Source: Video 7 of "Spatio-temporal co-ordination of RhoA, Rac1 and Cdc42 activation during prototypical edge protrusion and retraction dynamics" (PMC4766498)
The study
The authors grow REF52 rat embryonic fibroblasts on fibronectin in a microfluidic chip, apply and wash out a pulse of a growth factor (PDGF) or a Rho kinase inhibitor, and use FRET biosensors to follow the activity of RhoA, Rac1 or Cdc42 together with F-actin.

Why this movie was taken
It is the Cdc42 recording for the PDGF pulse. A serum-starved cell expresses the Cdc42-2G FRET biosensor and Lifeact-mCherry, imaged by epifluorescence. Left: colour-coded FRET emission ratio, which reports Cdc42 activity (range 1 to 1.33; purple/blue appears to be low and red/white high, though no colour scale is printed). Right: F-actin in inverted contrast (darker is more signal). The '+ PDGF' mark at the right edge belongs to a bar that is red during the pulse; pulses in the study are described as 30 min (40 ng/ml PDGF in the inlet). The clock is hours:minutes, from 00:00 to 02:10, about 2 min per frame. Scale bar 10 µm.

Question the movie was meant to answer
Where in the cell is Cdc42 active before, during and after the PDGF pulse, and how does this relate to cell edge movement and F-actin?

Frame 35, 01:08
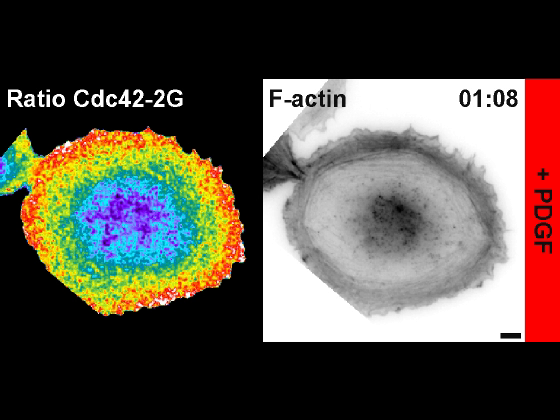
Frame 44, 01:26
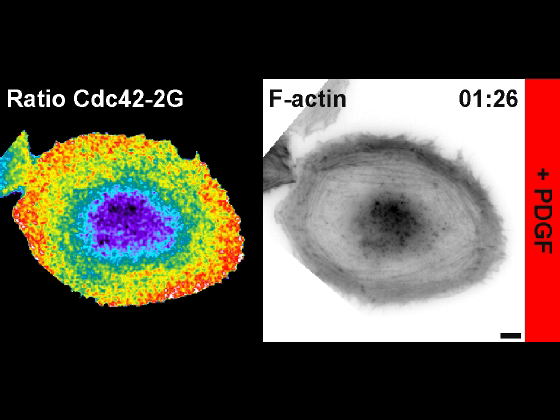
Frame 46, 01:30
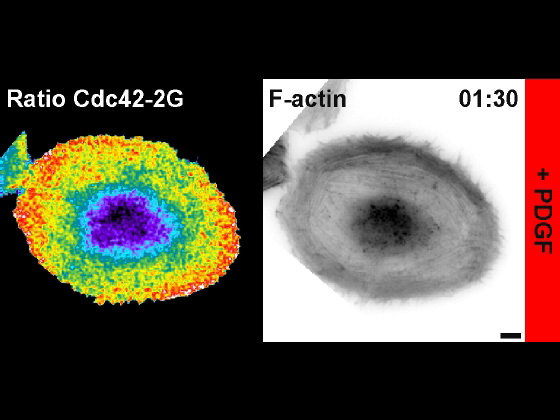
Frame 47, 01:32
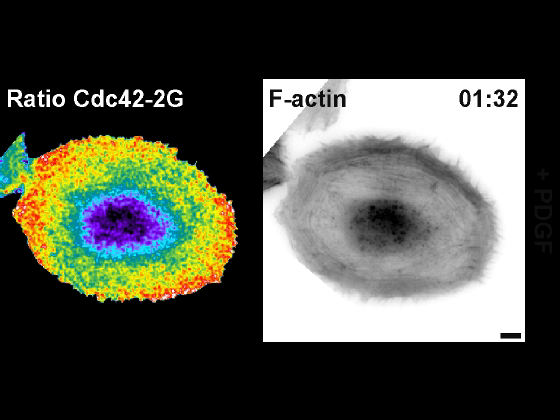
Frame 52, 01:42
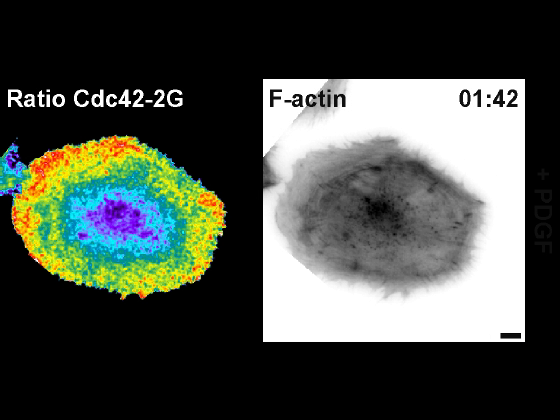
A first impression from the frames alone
Edges retract while Cdc42 stays high at the margin. From 01:26 the margin draws in and becomes spiky while the PDGF mark is still lit, yet high activity persists at the very edge on the far side. Before PDGF, low activity went with contraction, so the coupling seems to change during stimulation. Active Cdc42 can promote actin assembly, but MRCK, a Cdc42 effector, is known to raise myosin activity as well. Inference: either RhoA-driven tension overrides protrusion, or Cdc42 itself now feeds contraction.

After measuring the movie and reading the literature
Retracting cell edge keeps Cdc42 switched on
In this one fibroblast the edge starts to pull back late in the growth factor pulse while the protein switch Cdc42 is still more active at the edge than before the pulse, a result that the source paper already shows, plots and tentatively explains.

Does the edge of this fibroblast pull back while Cdc42 is still high, late in the PDGF pulse? Yes, in the one PDGF Cdc42 cell available. Area peaks at 01:16 and is down 8% by the last frame with the bar lit. Of 22 edge sectors analysed, 18 both draw in and keep a rim ratio above their own pre-pulse level; 16 of 22 once drift of the cell is removed. Drift matters most on the far side, where more than half of the apparent retraction is a shift; flank and base retract clearly, though the base is barely above its earlier ratio. The two outermost pixels are lower, so the signal is not a bright halo. Raw channels are not available, so a thickness artefact is unlikely but not excluded.

What drives the retraction is untested: myosin, RhoA, Rac1 and MRCK were not imaged in this cell. What can be tested is whether the link between Cdc42 and movement changes. Retracting sectors have a higher ratio late in the pulse (1.23) than before it (1.18-1.19), so the baseline has risen. The sign of the link has not reversed: rises and falls in ratio go with edge advance and withdrawal in all four phases, weakly under the bar (0.37, interval 0.06 to 0.64). Some results cut against a simple 'activity follows extension' rule: the raw level-velocity correlation flips between phases, late retraction lies above the protrusion path, and in the Y-27632 movie ratio follows radius poorly after washout, rising slightly as the cell shrinks.

High Cdc42 during retraction repeats in that Y-27632 cell (22 of 24 sectors above pre-drug level late under the bar, 21 and 23 of 24 after it). Retraction before the bar ends is seen there too, but not clearly in the RhoA movie (-1.6%) or at all in the Rac1 movie. The Rac1 rim falls below its pulse level as that cell starts to retract, then climbs again as it re-spreads.

The source paper has all of this except comment on the timing. Fig. 4G is this cell, with retraction starting inside the PDGF box; Figs 4H, 5H and S4H plot Cdc42 at the retracting front. The Discussion calls it surprising and offers RhoA-driven flow and a switch to MRCK. Keratinocyte work later placed Cdc42 with MRCK at retracting edges. The bar lasts about 45 min against a stated 30, with no dextran trace for this cell, so the early onset supports little.

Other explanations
(1) Cdc42 itself feeds contraction through MRCK (about 15-20% as a main cause). For: established biochemistry; the authors propose it; MRCKbeta co-localises with trailing-edge Cdc42 activity in keratinocytes; the late S10 rise of rim ratio during retraction fits it. Against: the ratio is highest in protrusion and stalling and falls as retraction goes on in S7. Not testable here.
(2) Edge or thickness artefact (about 5-10%). For: noisy thin margins, processed colours only. Against: outer 2 px are lower; the T17N sensor gives a flat profile in the paper.
(3) PDGF already leaving while the bar is lit (about 25%). For: the bar lasts about 45 min against a stated 30 min, and no dextran trace is shown for this cell. Against: in RhoA S5, with a similarly long bar, area holds until the bar ends. This would remove 'still stimulated' but not high Cdc42 in retraction.
(4) Whole-cell shift: explains more than half of the far-side motion, but not the flank, base or area loss.

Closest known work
PMC4766498 (source, opened): nearest; same cell, same result and same MRCK proposal. Left over: retraction starts about 14 min before the bar ends, visible in Fig. 4G but not discussed. PMC10881163 (opened): Cdc42 active in the retracting trailing edge of keratinocytes with MRCKbeta and N-WASP; different cell type, no pulse, adds Cdc42 depletion. PMC10724141 (opened): Rac coupled to protrusion, Rho to retraction, RhoA activation stimulates Cdc42 activity; different cells and perturbation. Listing only, not opened: PMC3940853 (MRCK review), PMC8418531 (ratio edge artefacts).

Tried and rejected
Sign reversal of coupling: not found. Instantaneous ratio against velocity was unstable: within-sector r +0.20 pre, -0.10 protrusion, +0.51 in frames 41-47, -0.58 in frames 47-56. This is the measure the reader asked for, and it does differ between phases, in favour of a changed coupling; I give it less weight because a level that lags a velocity behaves this way. Lag scan: pre-pulse peak at +2 frames (0.44); from pulse onset it keeps rising to +8 frames (0.75), so no lag is resolved. Fixed centre overstated the far-side retraction; repeated with a tracked centre. First script failed on bar detection, redone. ROCK or MRCK inhibition, myosin phosphorylation and dual sensors cannot be done with these files.

